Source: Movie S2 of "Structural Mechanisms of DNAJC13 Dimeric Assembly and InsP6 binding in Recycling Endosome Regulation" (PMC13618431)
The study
The authors examine the structure of DNAJC13 (RME-8), a large J-domain protein found at endosomes, and test how designed point mutations affect its work in sorting and recycling of endocytosed cargo.

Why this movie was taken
It belongs to live imaging of endosome shape during Transferrin uptake. The cells are most likely SUM159 human breast cancer cells lacking their own DNAJC13 and expressing DNAJC13 tagged with the green fluorescent protein mSG2. Whether this version is wild-type or mutant is not labelled, so it is unsure. Green: DNAJC13-mSG2. Magenta: fluorescent Transferrin (Alexa Fluor 647), an endocytic cargo added to the medium. White: overlap of the two colours. Single panel, spinning disk confocal, 60x objective, 37 °C. The printed clock runs from 0 to 20 min over 21 frames, about 1 min apart if evenly spaced. No scale bar is seen in the supplied frames.

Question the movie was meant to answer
What do the shape, position and movement of DNAJC13- and Transferrin-labelled structures look like over time after Transferrin is added?

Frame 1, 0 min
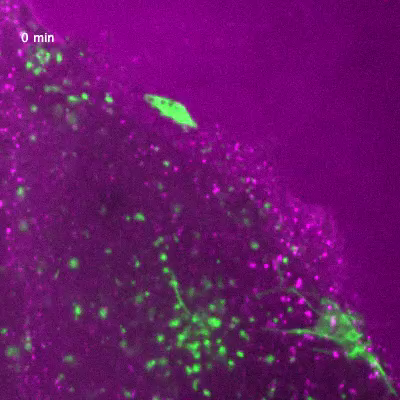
Transferrin in the medium binds its receptor, enters through clathrin-coated pits and reaches early endosomes, where acidity strips its iron. The receptor, still carrying Transferrin, is then sorted back to the surface, often through tubular carriers. In other work, DNAJC13 binds endosomal PI3P and, through its J-domain, recruits the chaperone HSC70 (PMC12404652). Its worm counterpart RME-8 works with SNX-1 to keep degradative and recycling domains apart (PMC9642905). The movie asks how DNAJC13 membranes behave as this cargo moves through.

Uptake has probably already begun at time zero: the surrounding medium glows with free Transferrin, and small Transferrin puncta crowd the cell margin, as newly formed endosomes, surface-bound receptor clusters or both. DNAJC13 mostly marks other, larger bodies, gathered in a cluster deeper in the cell and scattered elsewhere. Fewer than one in ten of the scattered bodies, and none in the cluster, clearly carries Transferrin, so little cargo has reached DNAJC13 compartments yet.

DNAJC13 also lines a long, thin process strung with puncta that leads into the cluster, which could be an endosomal tubule or aligned endosomes. At the margin it fills a dense spindle-shaped body and a branched, fibrous mass, both unusually large for endosomes. These may be extended membranes, protein assemblies or parts of a brighter neighbouring cell; one frame cannot decide.

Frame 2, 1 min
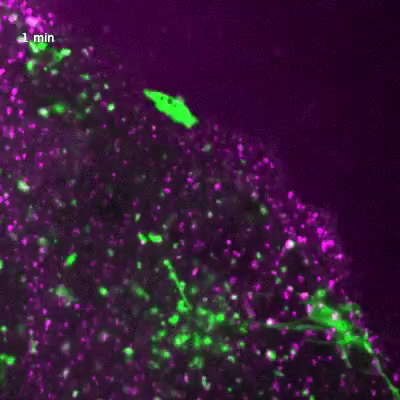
Transferrin is now moving from the cell surface into the endosomal system and beginning to reach DNAJC13 membranes. Its puncta are more numerous and extend well inward from the margin, and more structures carry both signals, mostly in the outer cytoplasm. Clathrin-coated vesicles can deliver cargo to early endosomes within a minute or two, so fusion with DNAJC13 endosomes is the likely route, although two separate vesicles lying close together would look the same. The medium looks much dimmer against the puncta; altered display contrast or focus could contribute, so brightness alone cannot measure uptake.

The deep DNAJC13 cluster reshuffles but stays mostly free of Transferrin, suggesting that cargo arrives there later or that these are less accessible compartments. The beaded process leading into it persists, so it is not a momentary alignment of endosomes. The branched mass is remodelling: its finer upper branches are no longer visible, and a doubly labelled punctum sits at the tip of an inward process. The spindle-shaped body barely changes, unlike the mobile endosomes.

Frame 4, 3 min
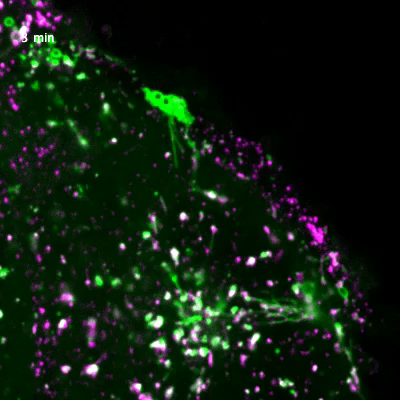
Transferrin has now reached the deep DNAJC13 cluster. About one in ten of its bodies clearly carried cargo at 1 min, but about seven in ten do by 2 min and eight in ten by 3 min, with stronger signal, so the cluster was loaded slightly late rather than inaccessible. Inward-moving endosomes probably fuse with it, as early endosomes do when dynein carries them along microtubules. The timing fits mouse fibroblasts, where Transferrin reaches early endosomes in 2–3 min and perinuclear ones in 3–5 min (PMC8946653). The medium's glow has almost vanished by 2 min while puncta stay as bright, so much of the free Transferrin near the cell has probably gone, by mixing, dilution or washing. Later uptake may therefore behave like a pulse. Many margin puncta still lack DNAJC13.

The branched mass has recast itself into a fan of fine processes pointing at the cluster, many carrying both signals, which favours cargo-bearing membrane tubules over a protein assembly. The spindle-shaped body begins to tubulate: it sprouts one short process by 2 min and several longer ones by 3 min. Motor pulling outpacing fission is my guess. Near the margin, some DNAJC13 bodies now appear as rings, consistent with coating of the limiting membrane of swollen endosomes.

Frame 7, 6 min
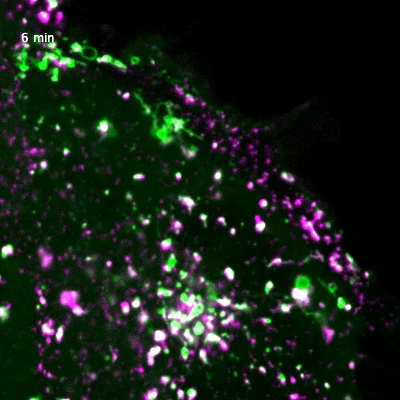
The large DNAJC13 membranes at the margin are being drawn out into tubules and are shrinking. The spindle-shaped body shrinks through 4 and 5 min as its processes lengthen almost to the deep cluster, carrying Transferrin beads along them. By 6 min those tubules are gone and only a looped, partly Transferrin-positive knot remains. This fits microtubule motors pulling membrane inward until it breaks or retracts, though loss from the focal plane is possible. The holes inside the body suggest packed vacuoles or a folded membrane network, so it now looks less like a protein assembly.

The fan thins in parallel, ending as a round DNAJC13 body with little Transferrin beside a compact, doubly labelled one. That could be cargo sorted into a separate domain, or simply two adjoining endosomes.

Meanwhile the deep cluster gains more Transferrin, in DNAJC13 bodies and in patches between them, so delivery still probably outpaces recycling there.

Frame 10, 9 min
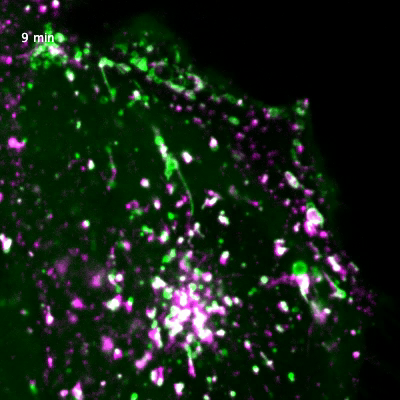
Transferrin is now concentrating around the deep cluster, where patches carrying it with little DNAJC13 spread between the doubly labelled bodies, roughly quadrupling in area from 7 to 9 min. This suggests cargo is moving beyond DNAJC13 endosomes, probably into a recycling compartment near the centrosome, though no marker identifies one. The timing agrees with mouse fibroblasts, where Transferrin reaches the juxtanuclear recycling compartment after 8–10 min (PMC8946653).

The looped knot breaks down by 8 min into a few small DNAJC13 rings. By 9 min a beaded chain lies nearby, trailing a long DNAJC13 tubule with little Transferrin toward the cluster, perhaps made from the same membrane. Other tubules come and go between frames, as expected if pulling and fission compete.

The round DNAJC13 body, an outlined ring with little cargo, stays beside its doubly labelled partner, which grows Transferrin-rich processes. Contact lasting several minutes could mean linked domains or tethered neighbours; it does not prove continuity.

The cell edge is spreading outward, and DNAJC13 rings and loops now line it, through local recruitment, arriving endosomes or a focus shift.

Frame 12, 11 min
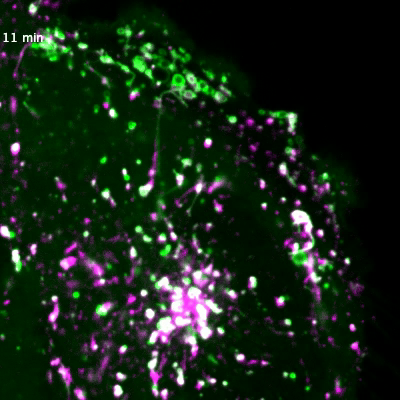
Transferrin has accumulated in a compact compartment at the heart of the deep cluster, where by 10 min it forms a nearly continuous core that holds at 11 min, with DNAJC13 endosomes packed around it. This strengthens the idea of cargo passing from DNAJC13 endosomes into a recycling compartment, probably beside the nucleus, although no nucleus is marked. Elongated Transferrin carriers with little DNAJC13 now lie beside it, but their direction cannot be read.

The beaded chain breaks up by 10 min: a round DNAJC13 body separates from a kinked, branched tubule whose Transferrin beads reach the cluster. By 11 min that tubule is gone and another, much straighter, runs inward from the margin rings, with Transferrin concentrated toward its bulbous tip. Repeated motor pulling and fission probably explain this turnover.

Near the margin, a swollen endosome coated with DNAJC13 and holding Transferrin stretches into a hook whose tubule reaches the older, ring-like DNAJC13 body beside the former fan. That ring still carries little Transferrin, so it either excludes this cargo or is only touching.

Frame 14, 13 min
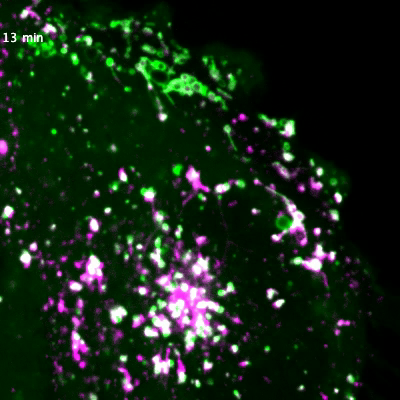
DNAJC13 membranes near the margin are pulling out tubules and losing them within one to two minutes, while the endosomes they come from persist. By 12 min the straight tubule from the margin rings has become kinked and side-branched, with a doubly labelled bulb partway along. By 13 min it is gone; a short, Transferrin-tipped stalk nearby may be its remnant or belong to a neighbouring body. The hooked endosome behaves alike: at 12 min a forked tubule runs from it toward the cluster, and by 13 min a tapered process points another way. Sharp bends and forks fit motors pulling along crossing microtubules, though fission and retraction cannot be told apart.

The round DNAJC13 body changes neighbours. By 12 min it lies against the hooked endosome, apart from the doubly labelled lumps that are probably its former partner, and it remains Transferrin-poor at 13 min. Separable contact fits tethering or chance better than one continuous endosome.

The margin rings have packed into a honeycomb, some with faint Transferrin inside, resembling the original spindle-shaped body and supporting clustered vacuoles there. The deep Transferrin core persists without clear growth, although its saturated signal could hide a further rise.

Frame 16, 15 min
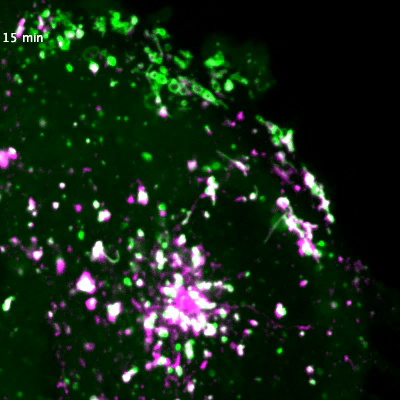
DNAJC13 endosomes now ring the deep Transferrin core more clearly, leaving a compact, DNAJC13-poor centre. By 15 min a row of doubly labelled endosomes radiates from it, and a thin, Transferrin-rich thread with little DNAJC13 runs outward. Both fit transport along microtubules spreading from a centrosome; the thread could be a recycling carrier, though its direction is unknown.

Tubulation also continues away from the margin: one doubly labelled endosome carries a curled tubule richer in DNAJC13 than Transferrin by 15 min. Not every tubule is therefore a cargo-rich recycling carrier.

The round DNAJC13 body shrinks at 14 min and is only a dim haze by 15 min, through coat loss, collapse or a focus shift. The hooked endosome beside it joins or abuts the next doubly labelled lumps, forming a knobbly chain with a new inward tubule. Contact with two neighbours in turn never visibly filled the round body, so it was probably a separate compartment.

The margin honeycomb loosens into a row of rings, again supporting clustered vacuoles.

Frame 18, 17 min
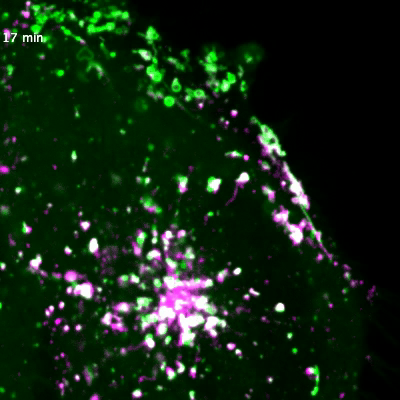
DNAJC13 endosomes near the margin go through a full round of tubulation. At 16 min the knobbly chain opens into a looped, branched network with a kinked tubule reaching inward. By 17 min it has condensed into compact, doubly labelled lumps. Pulling followed by retraction or fission would explain this, and the quick return to compact shape fits fluid membrane rather than a rigid assembly. A tubule along the cell edge, already present at 16 min, persists at 17, DNAJC13-rich near its endosome and Transferrin-rich farther out.

Another doubly labelled endosome extends an inward tail holding Transferrin but little DNAJC13, the pattern expected if cargo enters a tubule while DNAJC13 stays on the body. With the earlier DNAJC13-rich tubule, this suggests two kinds.

The outward Transferrin thread is reduced to an outer stretch at 16 min and gone by 17, consistent with a departing carrier or fragmentation. The deep core persists, with Transferrin-rich spokes, while Transferrin elsewhere falls by about an eighth from 15 to 17 min as DNAJC13 signal stays nearly steady. Recycling exceeding new uptake would do this, though bleaching could contribute. Margin rings remain mostly Transferrin-poor; they could be macropinosomes, though nothing here identifies them.

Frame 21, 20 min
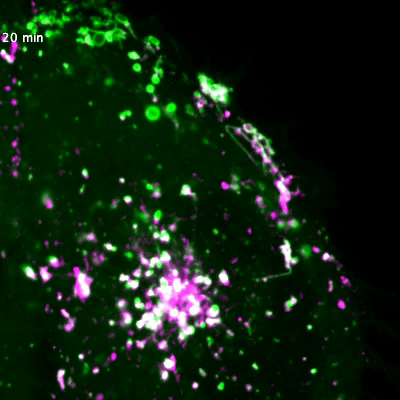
DNAJC13 endosomes are still tubulating at 20 min, while Transferrin remains concentrated in the deep core. Transferrin puncta elsewhere become sparser: most small, DNAJC13-free puncta that once crowded the margin have gone, as expected if internalised cargo is passed on or recycled with little left to replace it. Focus and the withdrawing edge may exaggerate the last minutes, because DNAJC13 structures also thin out.

A looped network along the cell edge sends out a DNAJC13-rich tubule that hooks at 19 min and by 20 min folds sharply into a long limb directed inward. Such a bend fits a tip transferred between crossing microtubules. A finer tubule from nearby rings lengthens through 19 min and is gone by 20.

A doubly labelled endosome separates from the Transferrin-rich end of the network and extends a kinked, beaded tubule toward the cell centre, probably under motor pull.

Farther along, the edge withdraws and scattered rings condense into a compact mass carrying both signals, though crowding may exaggerate their overlap. One neighbouring DNAJC13 vesicle looks larger yet remains Transferrin-poor, so DNAJC13 also coats compartments this cargo barely enters.

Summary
Transferrin enters with its receptor, reaches early endosomes and is normally recycled. In other work, DNAJC13 and its worm counterpart help endosomes keep recycling and degradative domains apart (PMC9642905). Here, Transferrin first occupied mainly margin puncta, while DNAJC13 marked other bodies, including a deep cluster and two large masses at the cell edge (0 min). Clear cargo was in about a tenth of deep-cluster bodies at 1 min, seven-tenths at 2 min and eight-tenths at 3 min. The medium's Transferrin glow almost vanished by 2 min, so uptake may have been pulse-like. Between 3 and 6 min the edge masses drew out inward processes and shrank, probably under microtubule motor pull.

From 8 to 10 min Transferrin formed a deep core poor in DNAJC13, ringed by DNAJC13 endosomes. The timing matches arrival in the recycling compartment of mouse fibroblasts (8–10 min, PMC8946653), although no marker identifies it here. The core persisted to 20 min, while Transferrin elsewhere fell by nearly a fifth from 13 to 18 min with DNAJC13 signal steady, as onward transport and recycling would produce if bleaching is minor. Throughout, peripheral endosomes extended, bent and lost tubules, while edge rings clustered and separated, mostly with little Transferrin.

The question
The movie answers partly. DNAJC13 structures include compact endosomes, rings, clustered vacuoles, edge networks and tubules; Transferrin structures include puncta, tubules, elongated carriers and a deep core. Overlap rises from few structures at 0 min to many by 2–3 min, and the core is clear from 10 to 20 min. Tubules are best seen at 3, 5, 12, 16 and 20 min, many lost within one to two minutes.

One-minute sampling cannot follow individual endosomes reliably or separate fission from retraction and focal drift; saturated signal hides any late change within the core. With one field, no control and an unlabelled genotype, the movie cannot show which behaviours depend on normal DNAJC13 function. This matters for the deep cluster: in other cells, J-domain and C-terminal DNAJC13 mutants gather endosomes near the nucleus (PMC12404652).

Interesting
1. DNAJC13 coats rings and vacuoles at the edge that mostly stay Transferrin-poor (11–20 min). One round body touched two cargo-filled neighbours in turn (6–15 min) without filling. They could be macropinosomes or another endosome class. The observation is fairly secure, the identity is not. Test with fluid-phase dextran, EIPA, and RAB5 and PI3P probes.

2. Large DNAJC13 masses at the edge at 0 min become tubules within minutes, and similar clusters form later. They could be membrane reservoirs of packed vacuoles, or a consequence of tagged-protein level or mutation. I am moderately sure they are membrane and unsure of their cause. Test with correlative electron microscopy, endogenous tagging, and wild-type and mutant cells side by side.

3. Tubules differ in composition: some are DNAJC13-rich (15 and 20 min), others Transferrin-rich (11 and 17 min). Sharp bends suggest transfer between microtubules. Two sorting routes are possible, but one tubule may change composition as it matures; my confidence is low to moderate. Their turnover contrasts with the relatively static SNX1 tubules reported after RME-8 depletion (PMC9642905). Test with second-scale volumetric imaging, SNX1 and microtubule labels, and nocodazole or dynein inhibition.

